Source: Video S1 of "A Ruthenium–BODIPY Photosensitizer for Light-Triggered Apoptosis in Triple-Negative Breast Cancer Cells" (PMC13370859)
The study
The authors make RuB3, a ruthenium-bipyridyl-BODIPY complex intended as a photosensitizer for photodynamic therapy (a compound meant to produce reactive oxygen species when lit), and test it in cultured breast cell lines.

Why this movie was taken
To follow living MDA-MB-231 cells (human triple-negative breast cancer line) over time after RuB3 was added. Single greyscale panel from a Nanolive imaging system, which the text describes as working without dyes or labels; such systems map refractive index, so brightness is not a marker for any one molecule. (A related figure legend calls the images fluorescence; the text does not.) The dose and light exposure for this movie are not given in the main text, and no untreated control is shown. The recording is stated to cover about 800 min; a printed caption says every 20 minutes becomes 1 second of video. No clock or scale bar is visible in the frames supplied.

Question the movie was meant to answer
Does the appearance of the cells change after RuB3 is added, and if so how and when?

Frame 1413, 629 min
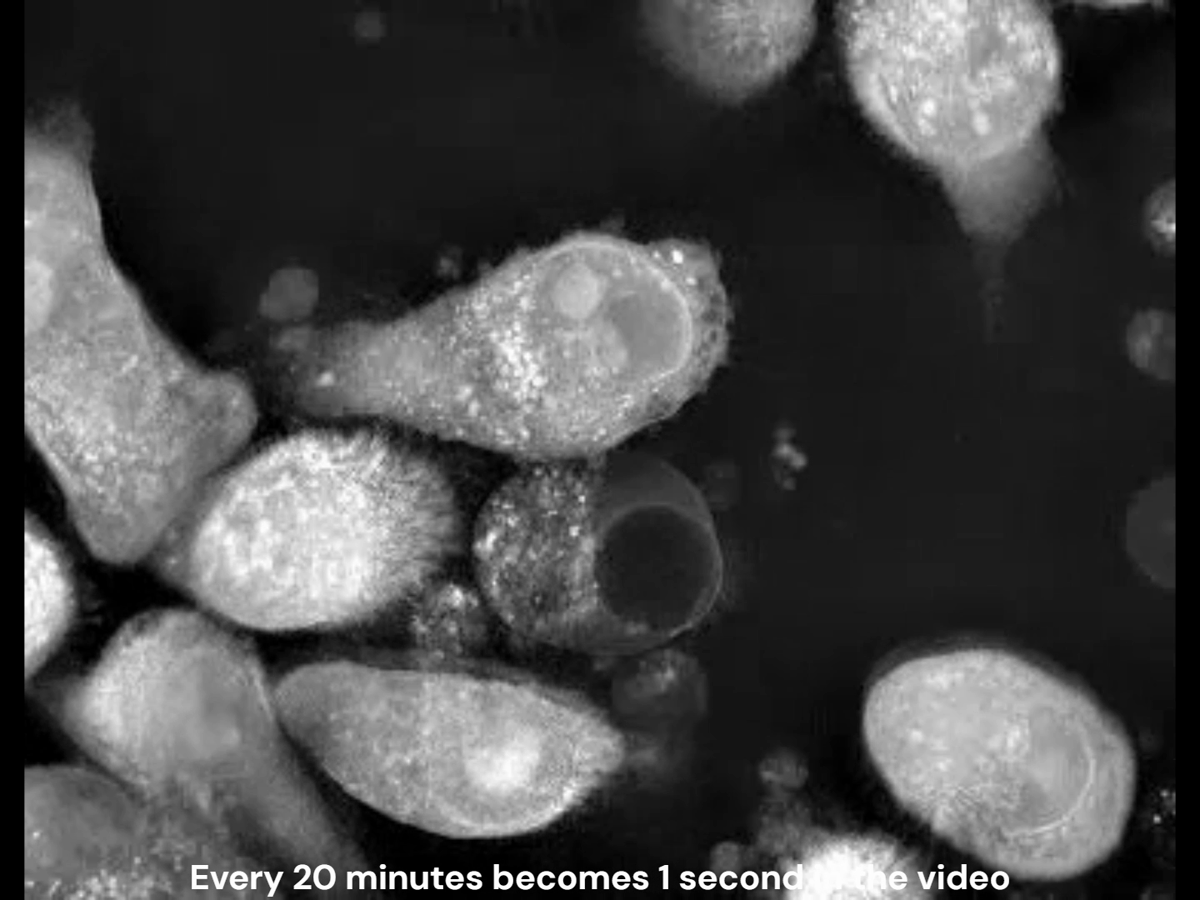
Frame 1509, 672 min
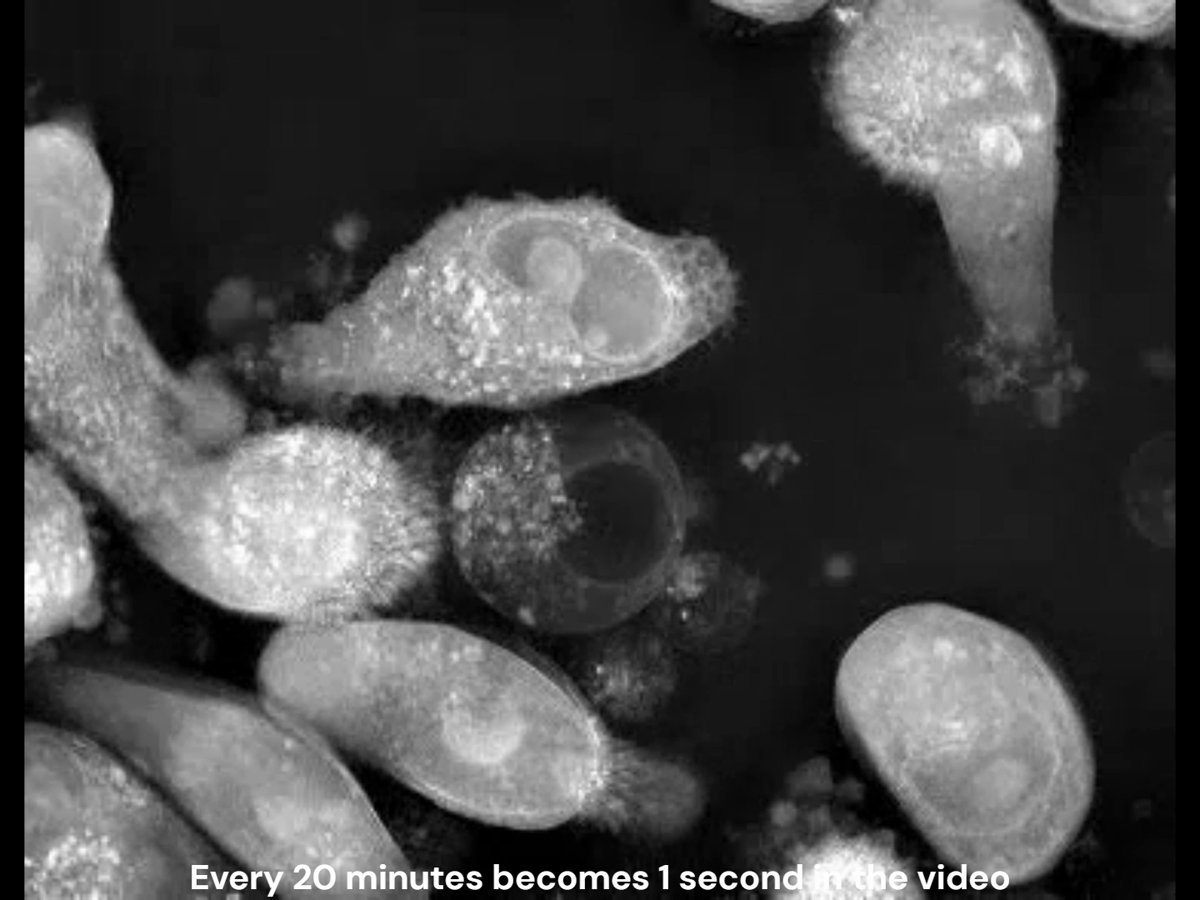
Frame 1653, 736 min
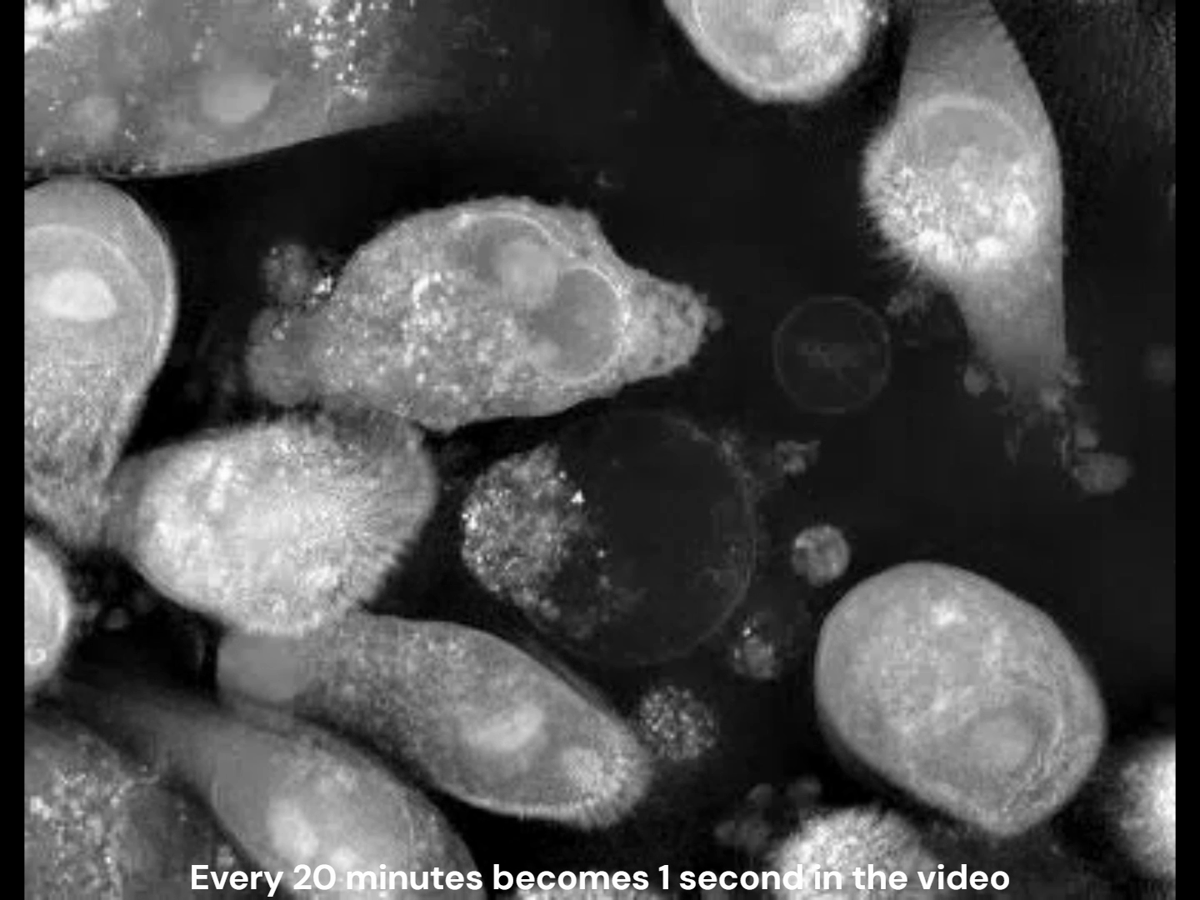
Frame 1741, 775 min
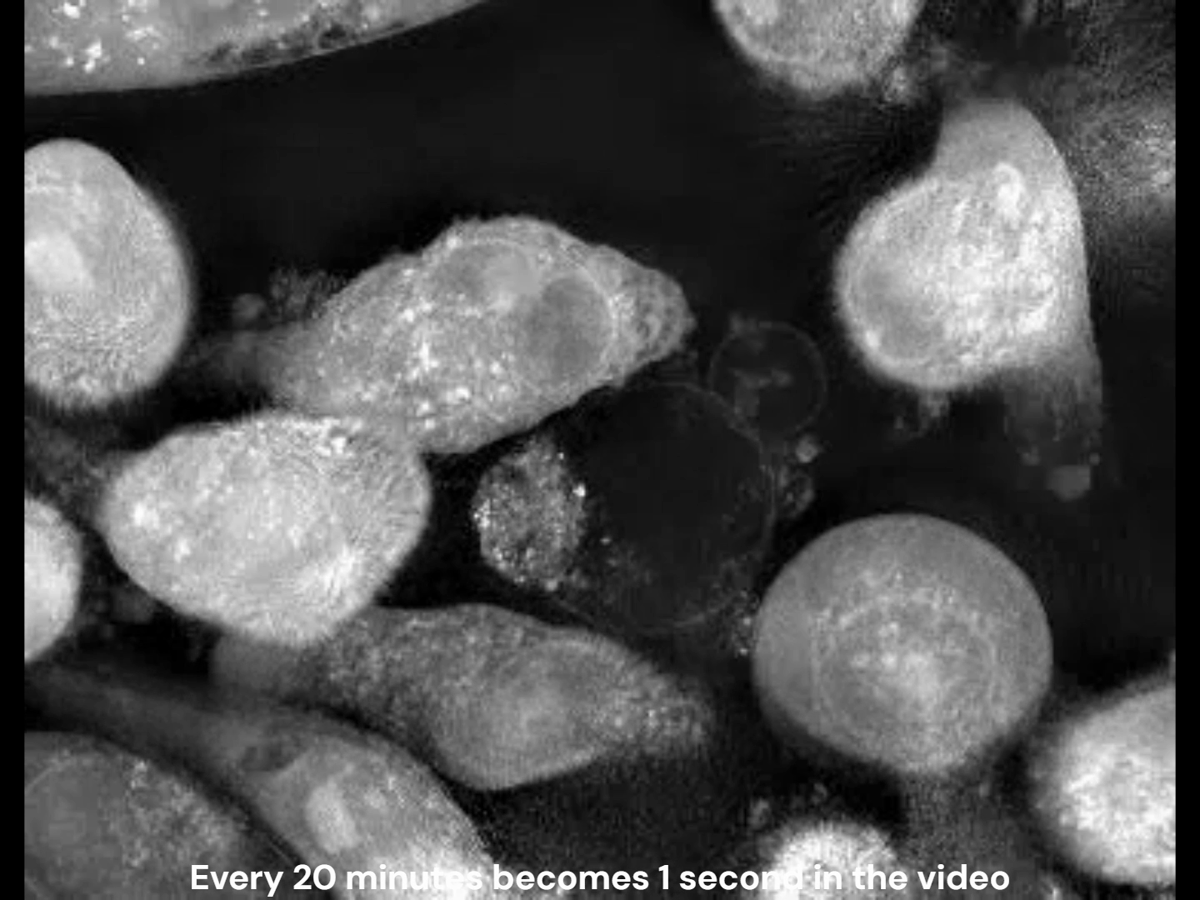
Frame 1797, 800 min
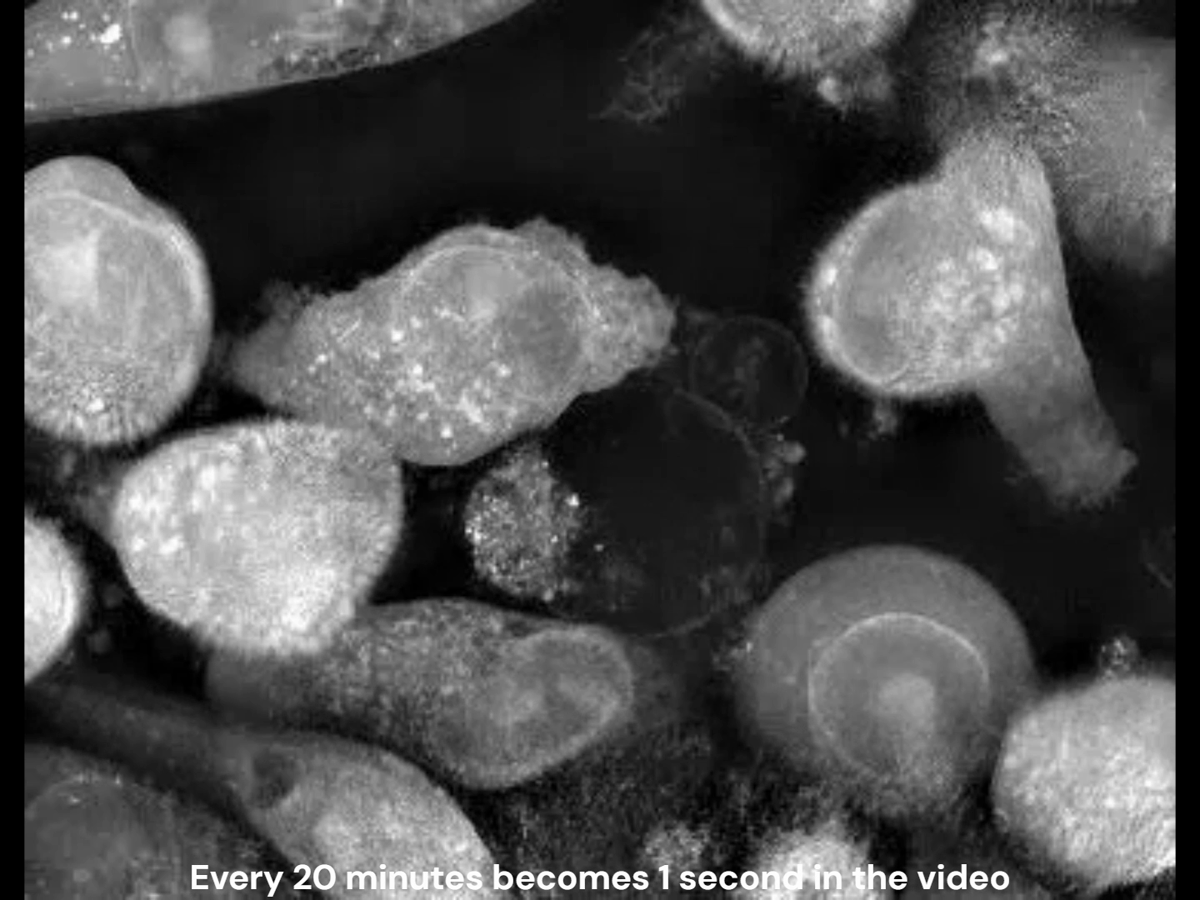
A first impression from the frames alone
A new, fairly large low-index compartment appears in another cell at the very end. Seen: a dark oval patch is present in this cell at 775 min and again at 800, but is not evident in the same cell at 736 or 754. The notes do not mention it. Inference: it may be a second large vacuole like the one that preceded the first death, so the recording could stop just before another collapse. A surface fold or a gap between overlapping cells is possible.

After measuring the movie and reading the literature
Small, flickering vacuole-like patch in a late cell
Near the end of the film a small dark, low-density pocket appears beside the nucleus of one elongated cell, but it flickers, stays several times smaller than the cavity seen before the earlier cell's collapse, and two other cells with similar-looking pockets stayed intact to the last frame, so it does not show that this cell was about to die.

What cannot be tested comes first. There is one film, no untreated control, no depth stack and no marker, and it stops before this cell's fate is known. The test of the forecast that could be run, steady growth, came out against it.

Near the end of the film, one elongated cell at the lower left acquires a dark pocket beside its nucleus, where body meets tail. The pocket is real: it is segmented in 9 of 14 independent images from frame 1696 to 1795 and keeps roughly the same position relative to the nucleolus in 8 of those 9. It starts earlier than the first reader thought, being visible at 746-748 min on the supplied clock.

It does not grow steadily. It vanishes from the measurement in 5 of 14 images, stays at 280-400 px (largest piece) during 1720-1756, and is 774-1362 px in the last three; the last image gives the largest area at all nine settings. The first dying cell's cavity, found by the same measure, rose from 1503 to 8255 px and was never lost after frame 805 until collapse. That cavity also fluctuated when small, so the present pocket cannot be excluded as an early stage, but it flickers for longer.

A small group of vacuoles is the likeliest reading. Its floor is brighter than open medium and it is two-lobed at 1741-1756. The nuclear pole and a surface fold remain serious rivals: early on it sits inside a bright arc, and at 1765 it seems to join the edge gap.

Two other cells carried similar-looking pockets by eye, and both are intact at the last frame. So 0 of 3 cells with small pockets were seen to collapse, against one collapse after one very large cavity. These numbers are small and not a survey. My automated measure could not confirm that the upper-left cell's pockets vanished, since gaps contaminate it.

The paper does not discuss vacuoles; Figure 4 follows only the first cell and labels its cavity condensed chromatin. Its clock fits the printed caption at an assumed 30 frames per second, giving about 1200 min rather than 800, so the pocket falls outside the published series. The paper's cytometry shows little death at 10 nM.

Low-density vacuoles in surviving breast cancer cells are known, as is drug-induced vacuolation in this line. What remains is a single ambiguous pocket in one cell, of low interest.

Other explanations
1) Nucleoplasm or an indentation at the nuclear pole, shown up as overlying cytoplasm thins. For: at 1675-1696 the patch lies inside a bright arc; other cells' nuclei are pale and trigger the same detector. Against: at 1741-1750 a bright line separates it from the region with the nucleolus; floor falls to 30-50. About 20%.
2) Surface fold, or gap at the tail junction or upper edge. For: position; apparent merging with the edge gap at 1765. Against: segmented as closed in 9 of 14 images, floor above gap values. About 18%.
3) Early stage of the large pre-collapse cavity (a subset of the vacuole reading). For: largest and deepest in the last image; the first cell's cavity was also 1000-1500 px early on and also fluctuated at frames 781-811 (442, 1016, 468, 1503, 1280 px), so early unsteadiness alone does not exclude it. Against: that cavity was continuous and growing within about 10 images; this one still drops out after 14. About 8%.
4) Reconstruction or compression artefact. For: blocky compression and fringing late in the film. Against: the patch follows the nucleolus across images. About 7%.

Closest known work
Nearest opened: PMC10669708 (passages read): optical diffraction tomography of large vacuoles in living MCF7 cells, which persist seemingly empty for hours and are linked to survival. Same: label-free index imaging and a low-density vacuole in a living breast cancer cell. Differs: massive vacuoles after engulfment, doxorubicin.
PMC5199013 (passages read): ROS-linked vacuolation from ER and mitochondria in MDA-MB-231 with withaferin A. Same line; differs in drug, method (EM) and extent.
PMC4329815 (passages read): review of macropinosome-derived phase-lucent vacuoles that coalesce before rupture, and of constitutive macropinocytosis in cancer cells. Differs in drug, cells and number of vacuoles.
PMC11790599 (abstract opening only): methuosis in breast cancer cells with tanshinlactone.
Left as new: only that such a pocket is seen in one RuB3-treated cell.

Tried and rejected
Steady growth: not found; basin absent in 5 of 14 images and intermittent across nine settings.
Open-threshold dark area: rejected, the window takes in the edge gap.
Whole-field count of dark basins: 0.6-2.4 per image, no late surge, but hits mix nuclei, gaps and texture.
Same basin measure on the two comparison cells: unusable as a pocket count, because gaps between cells enter (depths up to 1.0, areas to 6494 px). It does NOT confirm that the upper-left cell lost its pockets: small basins (229-323 px, depth 0.19-0.40) are still returned at 1285-1321. 'Fade' there is by eye only.
Earlier version of the patch in this cell: none seen by eye at 1450-1660; the cell is hard to follow before about 1420.
Duplicate frames were removed before counting.

